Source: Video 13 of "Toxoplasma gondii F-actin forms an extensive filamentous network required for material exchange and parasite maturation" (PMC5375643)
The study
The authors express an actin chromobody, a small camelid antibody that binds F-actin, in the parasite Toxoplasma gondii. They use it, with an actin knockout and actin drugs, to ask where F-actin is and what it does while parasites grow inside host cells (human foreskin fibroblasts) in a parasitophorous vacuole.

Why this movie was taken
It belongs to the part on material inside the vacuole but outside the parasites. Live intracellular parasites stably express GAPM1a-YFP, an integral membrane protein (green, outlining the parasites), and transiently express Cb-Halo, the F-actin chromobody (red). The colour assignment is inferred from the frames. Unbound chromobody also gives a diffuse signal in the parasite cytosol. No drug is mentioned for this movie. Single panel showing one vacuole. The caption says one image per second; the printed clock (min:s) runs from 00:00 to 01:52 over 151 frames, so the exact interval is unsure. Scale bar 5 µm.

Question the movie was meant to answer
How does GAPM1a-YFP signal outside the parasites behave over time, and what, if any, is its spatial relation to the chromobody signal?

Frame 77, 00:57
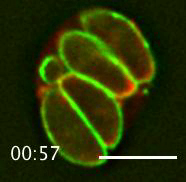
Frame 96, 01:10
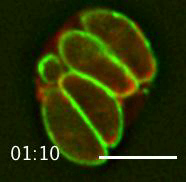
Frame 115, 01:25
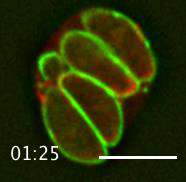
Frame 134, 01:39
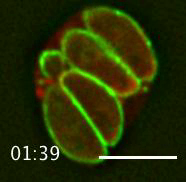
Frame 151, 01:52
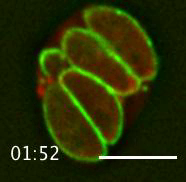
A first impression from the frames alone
A GAPM1a and chromobody double-positive spot resolves where the parasite cap is remodelling and then persists outside it. Seen: a small spot with both signals resolves among chromobody foci at about 01:04-01:07, blends with the fourth parasite's indistinct cap near 01:10, and stands apart from about 01:25 to the end. It keeps its place beside the foci. Its appearance coincides with the interval when the neighbouring GAPM1a cap is hardest to resolve. Inference: pellicle-derived membrane may be shed or drawn out from a parasite end and retained in an actin network, giving a possible source for extra-parasite GAPM1a. Neither release nor binding is visible, and spill-over from neighbouring foci may add chromobody signal.

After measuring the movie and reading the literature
Known actin-linked membrane vesicle, its origin unresolved
A dot of parasite membrane protein sitting among actin patches at the edge of the vacuole is real, but it is the vesicle the authors already point to in their Figure 8B, and the movie cannot show whether it was shed from a parasite.

The tests that would settle origin, a z-stack, photoconversion of the cap and drug treatment of this very spot, cannot be run on this file. What follows rests on one spot in one vacuole.

Between divisions, Toxoplasma parasites stay joined at their rear ends through a residual body rich in F-actin. The question is whether a small GAPM1a-positive dot there is pellicle released by one parasite and held by actin.

The dot is real. From about frame 115 to the end it is compact and clear of pellicle outlines: green along the best path to bright pellicle falls to about 0.6 of the dot's brightness, from about 0.9 or more in frames 96-111. The obvious right-edge vesicle falls to about 0.25 by the same measure.

The first description needs three corrections. Frame 86 is not its appearance: a spur occupies the place from about frame 26, and the dot half-separates at 84-92, merges, then separates again. That is what overlap near the resolution limit would give. It does not keep still: it moves 0.44 um while the two neighbouring bodies move 0.03 um. It follows the upper chromobody focus in y (r=0.85, 49 overlapping steps), weakly in x, and not the lower focus, so attachment to actin is suggested at one side and not shown. Finally, red at the dot exceeds what cross-talk (at most about 6 units) or chroma subsampling can supply, but it exceeds the neighbouring red ridge by only 3 units. It lies on chromobody signal; whether the dot itself is labelled, or blur reaches it, stays open.

The paper already has this dot. Figure 8B row ii arrows it at 1.10 to 1.40, described as GAPM1a vesicles apposed to and moving along chromobody filaments. Cytochalasin D reduces motile vesicles. The paper also describes maternal IMC collapsing into vesicles; earlier work showed maternal IMC recycled into daughters, and later work showed actin-based transport of parasite material through the residual body.

What is left is the suggestion that the neighbouring cap is the source. Both spots examined here (2 of 2) begin as spurs on parasite ends, which suits pinching-off. A vesicle lying beside pellicle, or pellicle just out of plane, would look the same in one widefield plane, and the right-edge vesicle itself re-merges optically late in the movie. Neither of the two other movies opened shows a release. I judge this an already reported vesicle, with shedding between divisions an untested possibility of about one in ten.

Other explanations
(1) Shed or drawn from a parasite cap during this movie, about 15%. For: before isolation the signal is a spur joined to pellicle, as at the right edge (2 of 2 spots). Against: the spot was already partly separate at 84-92, then blended again (0.7 > 0.95 > 0.6), and the right-edge vesicle also re-merges optically late, so a bridged look does not mean a membrane link.
(2) Out-of-plane pellicle, tether or parasite tip passing through focus, about 14%. For: the wedge body is mostly out of plane and caps fade and sharpen. Against: compact, isolated for 37 frames, and moves independently of both bodies. No z-stack to close this.
(3) Compression or noise artefact, about 1%: core-minus-annulus green is about 45 units over 34 aligned frames. For the chromobody half, cross-talk and chroma subsampling were tested and do not account for the red; optical spill-over from neighbouring foci remains possible.

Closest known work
Nearest: PMC5375643 (opened; source): same spot, same movie, called a GAPM1a vesicle on F-actin; what is left is only the suggestion that the neighbouring cap is its origin, which is untested.
PMC6744512 (opened, passages): MIC2 vesicles, and maternal MyoA as an IMC-associated marker, move through the residual body in an F-actin network; same idea of parasite material carried on actin, different markers.
PMC4134349 (opened, passages): maternal IMC marker GAP40 leaves the residual body and is recycled into daughters; offers an alternative source (maternal remnant); no interphase shedding in the passages read.
PMC6372287 (opened, passages): residual body links parasites through FRM3-dependent F-actin; no GAPM vesicle release in the passages read.
PMC5477499 (not opened; abstract opening only): myosin-dependent communication between parasites.

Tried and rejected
Onset at frame 86 as an appearance: rejected, a spur is present from about frame 26. Splice, bleaching or drift as cause: rejected. My earlier view that the spot moved with the lower focus came out against on testing (r 0.04 in y, 0.33 in x); the upper focus is the better partner, in y only. My earlier view that cross-talk or compression could supply the red bump was too broad: they supply at most a few units and do not account for the red level, but a separate red peak is still not shown. First path test forced links to two fixed parasites and gave one shared bottleneck, so it was replaced; same conclusion. A check stopped on a script error after the displacement table; the remainder was rerun in a check. Videos 3 and 12: no resolvable release. Annulus red dropped, because the annulus includes dark background.

